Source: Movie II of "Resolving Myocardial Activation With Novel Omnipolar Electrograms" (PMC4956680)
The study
The authors develop a way to compute the direction and speed of cardiac activation waves at single locations without first determining activation times, and test it in cell monolayers, tissue constructs, rabbit hearts and pigs.

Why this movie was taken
It is a raw optical recording used to check computed wave directions. A neonatal mouse cardiomyocyte monolayer is filmed with a CMOS camera (MiCAM Ultima, 0.05 mm/pixel, 333 Hz, about 3 ms per sample). Single panel: grey camera image with blue and green overlay. The main text does not name the monolayer dye or define the colours; they presumably encode the optical signal or its change, and scattered pixels may be noise. The printed clock is in ms; it reads 1506 in the first frame and 735 in the last, so playback loops or jumps back. Many frames are repeats. No scale bar.

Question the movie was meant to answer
Where does activation appear in the field, and along what path and in what direction does it travel over time?

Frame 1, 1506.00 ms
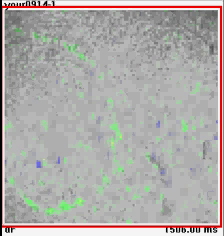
This is probably a sheet of neonatal mouse ventricular or mixed cardiomyocytes, coupled into one excitable tissue. When one cell depolarizes, its sodium channels open and current passes through gap junctions, bringing its neighbours to threshold. Calcium entry and release then drive contraction, and refractoriness behind the front normally prevents immediate re-excitation. If the camera has its usual 100 by 100 pixels, the field is about 5 mm wide. At the 10 to 20 cm/s often reported for neonatal cultures (17 cm/s in one rat co-culture, PMC9713696), a planar wave would cross in roughly 25 to 50 ms, or 8 to 17 samples. The experiment asks where activation enters and which way it travels, as a check on directions computed from electrograms. The dye is not named, so the signal could report voltage or calcium.

At this instant the monolayer shows only fragments of signal: a curved band near one edge, a thinner streak near the opposite edge, a broken strand through the middle, and scattered spots. Together the fragments trace parts of one curved outline. The clipped label under the image appears to read dF, a change in signal from a reference frame, so a blank field need not mean a resting sheet: cells that were as active in the reference as they are now would give no signal. The fragments could be the edge of a wave that has barely moved from its reference position, weak residual activity, or fixed structure shifting with contraction. A single frame gives no direction of travel.

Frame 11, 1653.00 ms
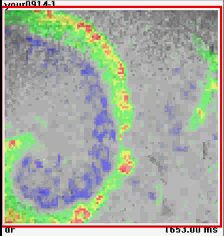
A curved wavefront is advancing outward through the monolayer as cells ahead of it are brought to threshold, probably by current through gap junctions. Faint fragments at 1506 ms join into a thin hooked line by 1551 ms, then widen on the convex side, so activation travels away from the enclosed area. A separate wave segment near the far edge also shifts outward.

The band's inner border hardly moves while its outer border advances, and cells just inside that fixed border give the opposite signal. This suggests the image shows change since a reference frame in which a wave already lay along the hook: cells active then have since recovered.

Along most of the arm the front gains 0.2 to 0.35 mm between 1551 and 1653 ms, and up to 0.5 mm on its upper stretch. That is roughly 0.3 cm/s if clock and scale hold, far slower than the 10 to 20 cm/s often reported. At one pinch the front does not advance at all, which suggests locally poor coupling or excitability. The hook's free end could be a spiral re-entry tip, but rotation is not yet shown.

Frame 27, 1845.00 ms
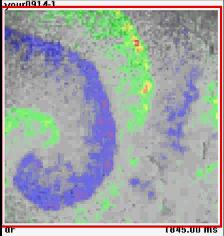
The wave breaks during this interval: the upper front keeps advancing outward as a pulse, while activation stays blocked at the pinch and the lower-outer limb fades to fragments with little advance, leaving a new free end at the pinch. Conduction there probably fails because cells are poorly coupled, less excitable or still refractory. Another stretch of the lower limb may simply leave the field. The upper front keeps to roughly 0.3 cm/s on the assumed scale, slowest near its new free end, and its trailing edge now moves too, as cells behind recover.

The inner free end grows into the formerly enclosed area and curls clockwise, through cells now presumably excitable again. This strengthens the case for spiral re-entry, although no full turn is shown. The distant segment is leaving the field.

The opposite signal deepens along a hook with a nearly fixed outer border, as expected if it marks the wave's position in a subtracted reference.

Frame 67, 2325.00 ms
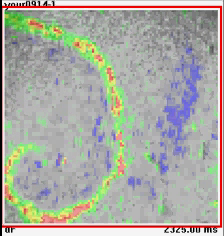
The re-entrant wave completes a turn. Its inner free end sweeps clockwise through recovered cells, and by about 2226 ms the wave lies almost where the reference wave was, so the two signals nearly cancel along the hook. By 2325 ms the front has moved just beyond that outline and its inner end curls inward again, repeating the earlier hooked shape. This supports the subtracted-reference explanation.

A trace of the old outer border at 2226 ms shows the wave was still slightly short of full return, so one turn takes roughly 740 ms, about 1.35 turns per second. Such slow conduction probably gives cells time to recover before the tip returns, sustaining rotation without a pacemaker.

The older upper arm fades by about 2133 ms, roughly half a millimetre short of the distant opposite signal. That signal persists through the hook's cancellation, so no matching wave returned there. Conduction toward that side probably failed, perhaps through weak coupling or low excitability, while rotation continued near the centre.

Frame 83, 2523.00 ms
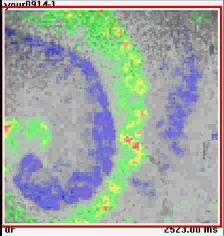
The spiral wave starts a second turn. Its inner end again curls clockwise, arching across the enclosed area and bending back toward the centre by 2523 ms, so cells there have regained excitability. The repeated path argues for a stable re-entrant circuit over a one-off wave break.

The outer arm keeps recruiting cells outward at roughly 0.3 cm/s on the assumed scale. Its apparent broadening is partly unmasking as it clears the subtracted reference, whose hook deepens behind it. A neutral gap now separates the two, showing that trailing cells have recovered. The active band is about 0.6 mm wide, implying some 200 ms of activity per cell, well short of the roughly 740 ms turn.

The pinch now conducts: the front lags there at first, but its cells activate between about 2466 and 2523 ms, a stage at which the first turn was blocked. The lower-outer limb therefore stays broad and joined to the upper arm, although the strongest signal thins to scattered patches and the front becomes ragged, suggesting uneven coupling or excitability. The arm has not yet reached the distant reference band.

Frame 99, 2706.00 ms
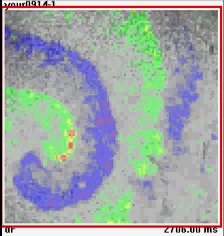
The spiral wave keeps rotating while its older outer arm weakens and breaks. The inner arm expands outward through recovered cells and its tip curls further clockwise. The strongest signal runs along its convex leading edge by 2706 ms, where cells have most recently activated. That edge advances at roughly 0.4 cm/s on the assumed scale, clearly faster than the outer arm, which now makes only 0.2 to 0.3 cm/s.

The link between outer arm and lower limb weakens by about 2619 ms and is gone by 2706 ms. The pinch itself conducts this time; the gap opens about 0.8 mm farther along the limb, near a dark strand, where the front has stood almost still while its neighbours moved on. Stalling that stays in one place favours a local weakness there, such as sparse or poorly coupled myocytes, over chance refractoriness. The limb's persistence at 2523 ms was a delay in failure, and its cut-off part still gives signal. The remaining arm loses its strongest signal, so activation there is probably weaker or less synchronous.

This arm still falls short of the distant reference band. With a 740 ms period, it should coincide with that band near 2990 ms if conduction survives.

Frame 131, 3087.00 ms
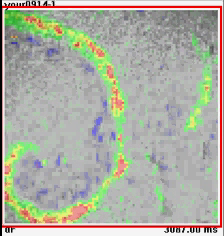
The spiral wave completes a second turn and starts a third. Its inner arm expands through recovered cells until, by about 3003 ms, it cancels the hooked reference, so the wave is hidden, not extinguished. By 3087 ms a thin, intense hook emerges just outside that outline as new cells activate. Two turns in about 1,500 ms imply roughly 750 ms each. This fits sustained re-entry without a pacemaker.

The front advances well along the upper arm but barely at a narrow point on its outer side. A similar pinch formed on the first turn, favouring a fixed weakness in coupling or excitability.

The weakened outer arm also reaches the distant reference band, which fades by about 2946 to 3003 ms, and a short segment then appears beyond it. Failure on that side is therefore intermittent, possibly every other turn, though two turns cannot establish that. The cut-off lower limb survives too: as a shrinking patch it creeps about 1 mm outward at nearly 0.3 cm/s, cancels a short reference band beside the dark strand by about 2946 ms, and lies just beyond it as a thin streak at 3087 ms. The break therefore split the wave into two conducting pieces without extinguishing either.

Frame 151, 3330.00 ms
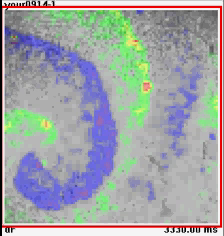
The spiral wave continues its third turn, and its lower limb again fails to conduct. The upper arm advances outward at about 0.3 cm/s on the assumed scale, with its strongest signal along the leading edge, while cells behind recover and leave a neutral gap before the re-exposed reference hook. The front hardly advances at the pinch, where the limb parts from the upper arm by 3330 ms. Below it, the limb thins by 3240 ms and breaks into weak patches. The first turn broke at this same pinch at the same stage, whereas on the second the pinch conducted late and the break came farther along the limb. The pinch is therefore probably a site of weak coupling or excitability whose conduction varies from turn to turn.

The inner end curls clockwise into the enclosed area and bends back toward the centre, so those cells were excitable again. This closely repeats 1845 ms, 1,485 ms earlier, giving about 740 ms per turn.

The distant segment moves outward to the field edge, uncovering the reference band there and confirming that activation had crossed it. If failure alternates, the present upper arm should die before reaching that band.

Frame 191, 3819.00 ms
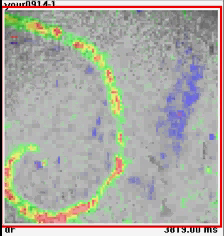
The spiral wave completes a third turn and starts a fourth, while its previous upper arm dies before reaching the far side. The inner arm expands clockwise through recovered cells, merging with the hooked reference by 3723 ms so that the two nearly cancel. By 3819 ms a thin, intense hook emerges just outside that outline as new cells activate, again barely advancing at the pinch. Three turns since 1506 ms average about 740 ms, so the circuit is steady.

The old arm breaks up by 3483 ms and is almost gone by 3582 ms, and the distant reference band stays uncancelled, as predicted for alternating failure. Counting the reference wave itself, conduction there runs success, failure, success, failure, which strengthens the case for 2:1 block. The failing arm dies about half a millimetre short of the band, so the tissue leading to it, which fired on the previous turn, probably recovers too slowly to conduct every wave. Both dying arms had first been cut at the pinch, so the block may begin there. Alternating calcium release weakening every second wave remains possible.

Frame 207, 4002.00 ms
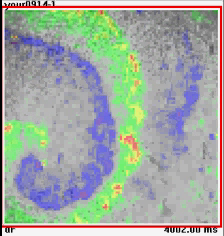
The spiral wave advances through its fourth turn, and this time the lower limb keeps conducting. The limb remains broad and continuous at 4002 ms, close to its state at 2523 ms, two turns earlier. At about the same phase one turn ago it was thinning before it broke. I would therefore qualify the fixed-weakness reading: the site may be permanently weak, but how well it conducts also seems to alternate from turn to turn, probably because its cells recover incompletely after a stronger beat.

Activation hesitates at the pinch until about 3915 ms, then catches up by 4002 ms, so conduction there is delayed rather than blocked. Well-activated neighbours on both sides probably supply the extra current. Elsewhere the front keeps to roughly 0.3 cm/s on the assumed scale, while trailing cells recover and uncover the reference hook.

The inner end again curls clockwise into recovered cells. The distant reference band remains uncancelled; if 2:1 block holds, this arm should reach it near 4430 ms.

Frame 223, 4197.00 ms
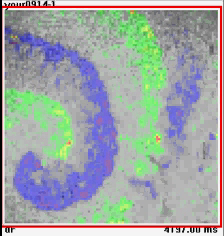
The spiral's lower limb fails after all, so its continuity at 4002 ms was a delay. It thins by about 4053 ms, parts from the upper arm by 4098 ms, and the gap then widens, leaving a separate patch near the field edge. The gap opens well beyond the pinch, which is conducting, and in the same place near the dark strand as at 2661 to 2706 ms, two turns earlier. Two weak sites therefore seem to shape the limb: the pinch, which blocks on alternate turns, and this second site, where the limb breaks when the pinch lets the wave through. Alternation at the pinch is probably because its cells recover unequally from turn to turn.

The upper arm survives, advancing at 0.2 to 0.3 cm/s on the assumed scale and slowest toward its broken end, but loses most of its strongest signal, perhaps through weaker or less synchronous activation. Behind it the inner arm expands and its tip curls clockwise through recovered cells. The two fronts lie about 2 mm apart, roughly this speed times the 740 ms period, as expected for successive waves from one rotor. The upper arm has not yet reached the distant reference band, so the 2:1 block prediction remains untested.

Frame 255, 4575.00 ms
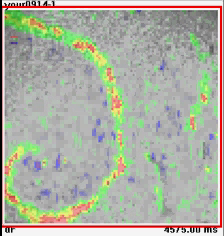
The spiral wave completes its fourth turn and starts a fifth, and its older upper arm survives to the far side as predicted for 2:1 block. That arm's trailing remnant weakens by 4383 ms, but its front reaches the distant reference band, which thins and vanishes by 4488 ms. A short, intense segment then appears beyond it. Including the reference wave, conduction there runs success, failure, success, failure, success, probably because tissue on the way recovers too slowly to follow every turn.

The inner arm's strongest signal gathers at its clockwise-moving edge by 4296 ms, where cells have just activated. At 4488 ms hook and distant band cancel together, so activity is hidden, not absent. Four turns in about 2,980 ms give 745 ms each, yet the whole pattern repeats only every second turn.

The cut-off lower limb also keeps conducting: it creeps about 1 mm outward as a shrinking patch, the short reference band beside the dark strand cancels by 4488 ms, and a faint streak just beyond that band at 4575 ms is probably its surviving front, as it was at 3087 ms. The front still lags at the pinch.

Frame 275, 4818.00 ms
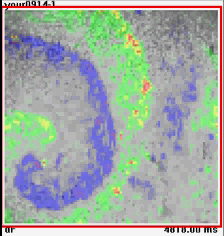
The spiral wave advances through its fifth turn, and its lower limb again fails early. By 4770 ms the limb is thin and weak below the pinch, and by 4818 ms only patches connect it to the upper arm. This phase matches 1845 and 3330 ms, two and four turns earlier, which strengthens the case for alternation: the pinch conducts poorly on one turn and with only a delay on the next, probably because its cells have not recovered equally.

The upper arm still moves outward at about 0.3 cm/s on the assumed scale, but its strongest signal becomes sparse, so activation is probably weaker or less synchronous. The inner end curls clockwise into recovered cells.

The distant segment reaches the field edge, uncovering the reference band. The streak beside the dark strand fades by about 4620 ms and a short reference band then reappears behind it, as expected if the cut-off limb had crossed that band and its cells have since recovered. If 2:1 block holds, the upper arm should die by about 5070 ms.

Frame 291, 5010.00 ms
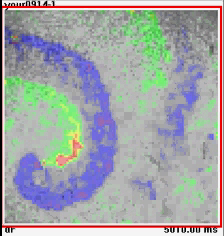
The spiral wave's older upper arm is dying on schedule for 2:1 block, while the inner arm carries the rotation onward. The lower limb parts from it at the pinch by 4866 ms and is nearly gone by 4962 ms, and the upper arm then shortens progressively from its broken end. By 5010 ms it has lost nearly all its strongest signal and remains only as a ragged patch, although its surviving front still advances at roughly 0.25 cm/s on the assumed scale. Cells at the broken end have active neighbours on only one side, so they probably supply too little current to excite incompletely recovered cells ahead. The distant reference band is still uncancelled, but final failure is not yet shown.

The inner arm expands faster, at 0.3 to 0.4 cm/s, as cells behind it recover. Its tip sweeps clockwise back to the reference hook's inner end by about 4962 ms. The strongest signal gathers along the leading edge near the tip, where cells have just activated, probably more fully or synchronously because they had longer to recover.

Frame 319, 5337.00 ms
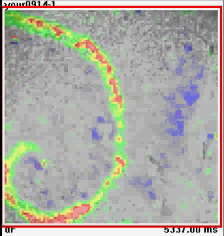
The spiral wave completes its fifth turn and starts a sixth, while its previous upper arm dies as predicted for 2:1 block. That arm is in scattered fragments by 5058 ms and gone by 5145 ms, and the distant reference band stays uncancelled. Conduction there has now alternated over six successive waves, counting the reference wave. The arm dies short of the band, so the tissue leading to it probably recovers too slowly to conduct every turn.

The inner arm spreads through recovered cells until, at 5244 ms, it cancels the hooked reference almost completely. Five turns therefore average about 748 ms, and the wave near the centre retraces its path even on a turn when the far side fails. This suggests a regular rotor, with the alternation arising mainly in tissue it drives farther out.

By 5337 ms newly activating cells form a thin, intense hook outside the old outline. The front lags again at the pinch, advancing roughly half as far as along the upper arm. It remains continuous, suggesting delayed conduction without block.

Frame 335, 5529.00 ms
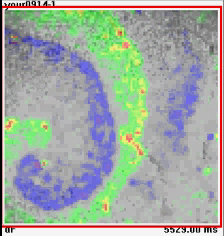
The spiral wave advances through its sixth turn with its lower limb still conducting, as expected if early and late failure alternate. At 5529 ms the limb is broad and continuous to the field edge, whereas one turn earlier, at 4770 ms, it was already thin and weak. It resembles 2523 and 4002 ms, four and two turns back, so its cells have probably recovered more fully after the previous wave failed early there.

The pinch again delays activation without blocking it. The front there narrows and lags until about 5481 ms, then by 5529 ms its cells give strong signal well behind the neighbouring front, consistent with late firing. Elsewhere the front keeps to about 0.3 cm/s on the assumed scale. The upper arm's strongest signal thins to scattered patches, while recovering cells behind it uncover the reference hook.

The inner end pushes as a blunt tip into recovered cells. If alternation holds, the limb should part near 5590 ms and the upper arm reach the distant band near 5980 ms.

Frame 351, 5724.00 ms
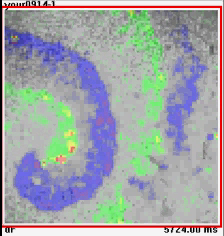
The spiral wave's lower limb breaks from the upper arm on schedule. The link narrows by 5577 ms and is down to faint fragments by 5631 ms, matching the late failures two and four turns earlier in both timing and place, beyond the conducting pinch and near the dark strand. The cut-off limb keeps activating cells near the field edge, with strong signal until about 5676 ms. The upper arm's broken end then creeps toward the gap, so block there may be incomplete.

Cells at the pinch have caught up by 5577 ms, but the upper arm advances at only about 0.2 cm/s toward its broken end and nearly 0.3 cm/s farther along, on the assumed scale. By 5724 ms it is ragged and has lost most of its strongest signal, probably because incompletely recovered cells supply less current. It lies just short of the distant reference band, which is not yet cancelled.

The inner arm advances at about 0.4 cm/s, and its tip curls clockwise to the reference hook's inner end, about one turn after doing so near 4962 ms. The rotor thus stays regular while its outer arm weakens.

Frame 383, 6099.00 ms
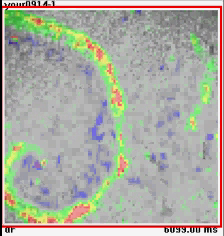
The spiral wave completes its sixth turn and starts a seventh, and its older arm reaches the far side, as predicted for 2:1 block. That arm's signal fades by 5910 ms as its trailing cells recover, but its front progressively cancels the distant reference band, gone by 6009 ms. At 6099 ms a segment appears beyond it. Conduction there has now alternated over seven successive waves, so tissue leading to the far side probably still recovers too slowly to follow every turn. The cut-off lower limb creeps about half a millimetre outward as a shrinking patch and largely cancels the short reference band beside the dark strand by about 6009 ms, so it too keeps conducting after the break.

The inner arm, activating most strongly near its clockwise-moving tip at 5775 ms, spreads until it nearly cancels the hooked reference between 5964 and 6009 ms. Six turns therefore average about 747 ms, with no sign that the rotor is slowing or drifting. By 6099 ms an intense, continuous hook lies just outside the old outline, narrowed again at the pinch. If alternation holds, its upper arm should die by about 6640 ms.

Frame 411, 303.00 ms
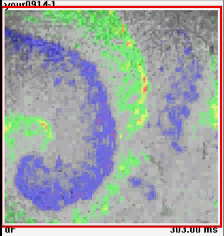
The clock restarts near zero, so this is the same spiral wave about two turns before the first frame shown, not its seventh turn. At 12 ms the sheet is almost signal-free because the wave is being subtracted from itself, which places the reference at or near clock zero. The field at 1506 ms looked similarly blank because two turns, about 1,494 ms, had brought the wave back.

By 60 ms newly activated cells form a thin hook just outside that outline, which then advances at about 0.3 cm/s on the assumed scale. The front hardly advances at the pinch. The lower limb is continuous at 207 ms but reduced to patches by 303 ms, parted from the upper arm at the pinch. This matches the early failures at 1845, 3330 and 4818 ms, so alternation was probably already established when recording began. The inner end curls clockwise into recovered cells, and the distant segment moves outward to the field edge. If the pattern holds, the upper arm should die by about 650 ms; the 6640 ms prediction cannot be tested here.

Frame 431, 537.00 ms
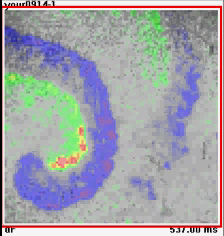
The spiral wave's outer arm is failing while its inner arm keeps the rotation going, repeating the state at 5010 ms almost exactly six turns earlier. The lower limb is essentially gone by 399 ms. The upper arm then loses its strongest signal and dies back nearly 1 mm from its broken end, leaving a ragged patch by 537 ms. On the assumed scale its front advances at about 0.2 cm/s toward the broken end and about 0.3 cm/s farther up. Cells at a free end, with active neighbours on only one side, may supply too little current to those ahead. However, the same stretch was about equally slow on turns when the arm survived, so poorer local tissue probably contributes.

The inner arm expands at 0.3 to 0.4 cm/s, and its tip sweeps clockwise to the reference hook's inner end by about 498 ms. The strongest signal gathers along its leading edge near the tip, where cells have just activated, probably after fuller recovery. The distant reference band remains uncancelled, so the predicted death by about 650 ms looks likely but is not yet shown.

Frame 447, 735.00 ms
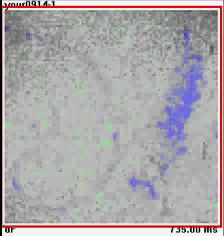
The spiral wave completes the first turn after clock zero, while its older upper arm dies before reaching the far side, as predicted. That arm is in fragments by 594 ms and essentially gone by 639 ms, and the distant reference band and the short band beside the dark strand stay uncancelled at 735 ms. Counting the reference wave, far-side conduction has now alternated over nine successive waves. The arm again dies short of the band, so the tissue leading to it probably recovers too slowly to follow every turn.

The inner arm spreads clockwise and outward until the hooked reference is only a thin rim at 681 ms and nearly vanishes by 735 ms. Its signal fades mainly because it overlaps the reference, so the wave is hidden, not extinguished. Slight traces along the old outer border suggest it is just short of full return, consistent with about 747 ms per turn.

Activation therefore circulates clockwise around a compact pivot inside the field, a little under 1 mm from one edge on the assumed scale, and travels outward, with no visible outside source. Whether the rotor turns around a fixed defect or purely refractory tissue remains unresolved.

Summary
Cardiomyocytes in the monolayer excite their neighbours, presumably through gap junctions, then must recover before firing again. A wave's free end can therefore turn into recovered cells and re-excite the sheet. The clock runs to about 6100 ms, then restarts near 0; 735 to 1506 ms is not shown. Throughout, one spiral wave turns clockwise about every 748 ms with no visible outside trigger, and it was already running at clock zero. The overlay appears to subtract a frame near zero, so the central wave seems to vanish when it retraces that outline (735, 1506 ms) although it is still present. On every turn shown the lower limb breaks from the outer arm. On alternate turns the front is blocked at a pinch and the break comes early, there (near 303, 1845, 3330 and 4866 ms). On the others the pinch conducts late and the break opens about 0.8 mm farther along (near 2661, 4098 and 5631 ms). Arms cut at the pinch die short of the far side, near 639, 2133, 3582 and 5145 ms. Arms that pass it get across, near 3003, 4488 and 6009 ms, and the cut-off limb also keeps creeping outward. The central circuit continues regardless.

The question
Activation circulates clockwise, as displayed, around a compact pivot a little under 1 mm from one edge on the assumed scale. The inner tip moves into the enclosed area (5529 ms), sweeps round toward the reference hook's inner end (2706, 4197 ms), then expands outward to replace the hook at nearly 0.4 cm/s. The outer arm travels across the sheet toward the opposite side, slowing from about 0.35 to 0.25 cm/s, and lags or blocks at the pinch. Far-side cells are reached on alternate turns: the distant reference band is cancelled at 1506 ms but not at 735 ms. The movie answers path and direction clearly, but origin only partly. Initiation was not recorded, parts of the arms lie beyond the edge, and subtraction hides some wave positions.

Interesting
1. Far-side conduction alternates over nine successive waves, in step with block or delay at the pinch, while the rotor stays regular. The alternation lies beyond a fairly sharp border running out from the pinch; tissue nearer the rotor fires every turn. This suggests 2:1 block in slowly recovering tissue, or alternating calcium release. The pattern is quite certain, the cause is not. Test it with simultaneous voltage and calcium mapping while pacing around 748 ms.

2. The wave is far slower than the 10 to 20 cm/s often reported for neonatal cultures (17 cm/s in a rat co-culture, PMC9713696), and slower even than strands of mouse stem cell-derived cardiomyocytes (5.5 cm/s, PMC4585316). Poor coupling or reduced sodium current could explain this and let a circuit fit in a few millimetres. I am moderately sure, because scale and dye are unconfirmed. Calibrate the scale, measure upstroke speed, stain connexin 43 and try coupling enhancers.

3. The pinch and the later break recur at two nearly fixed sites, suggesting sparse myocytes, fibroblasts or weak junctions. The sites are likely real, their nature is a guess. Stain the same field afterwards and pace from several directions: a structural weakness should stay in place, whereas purely refractory block should move.

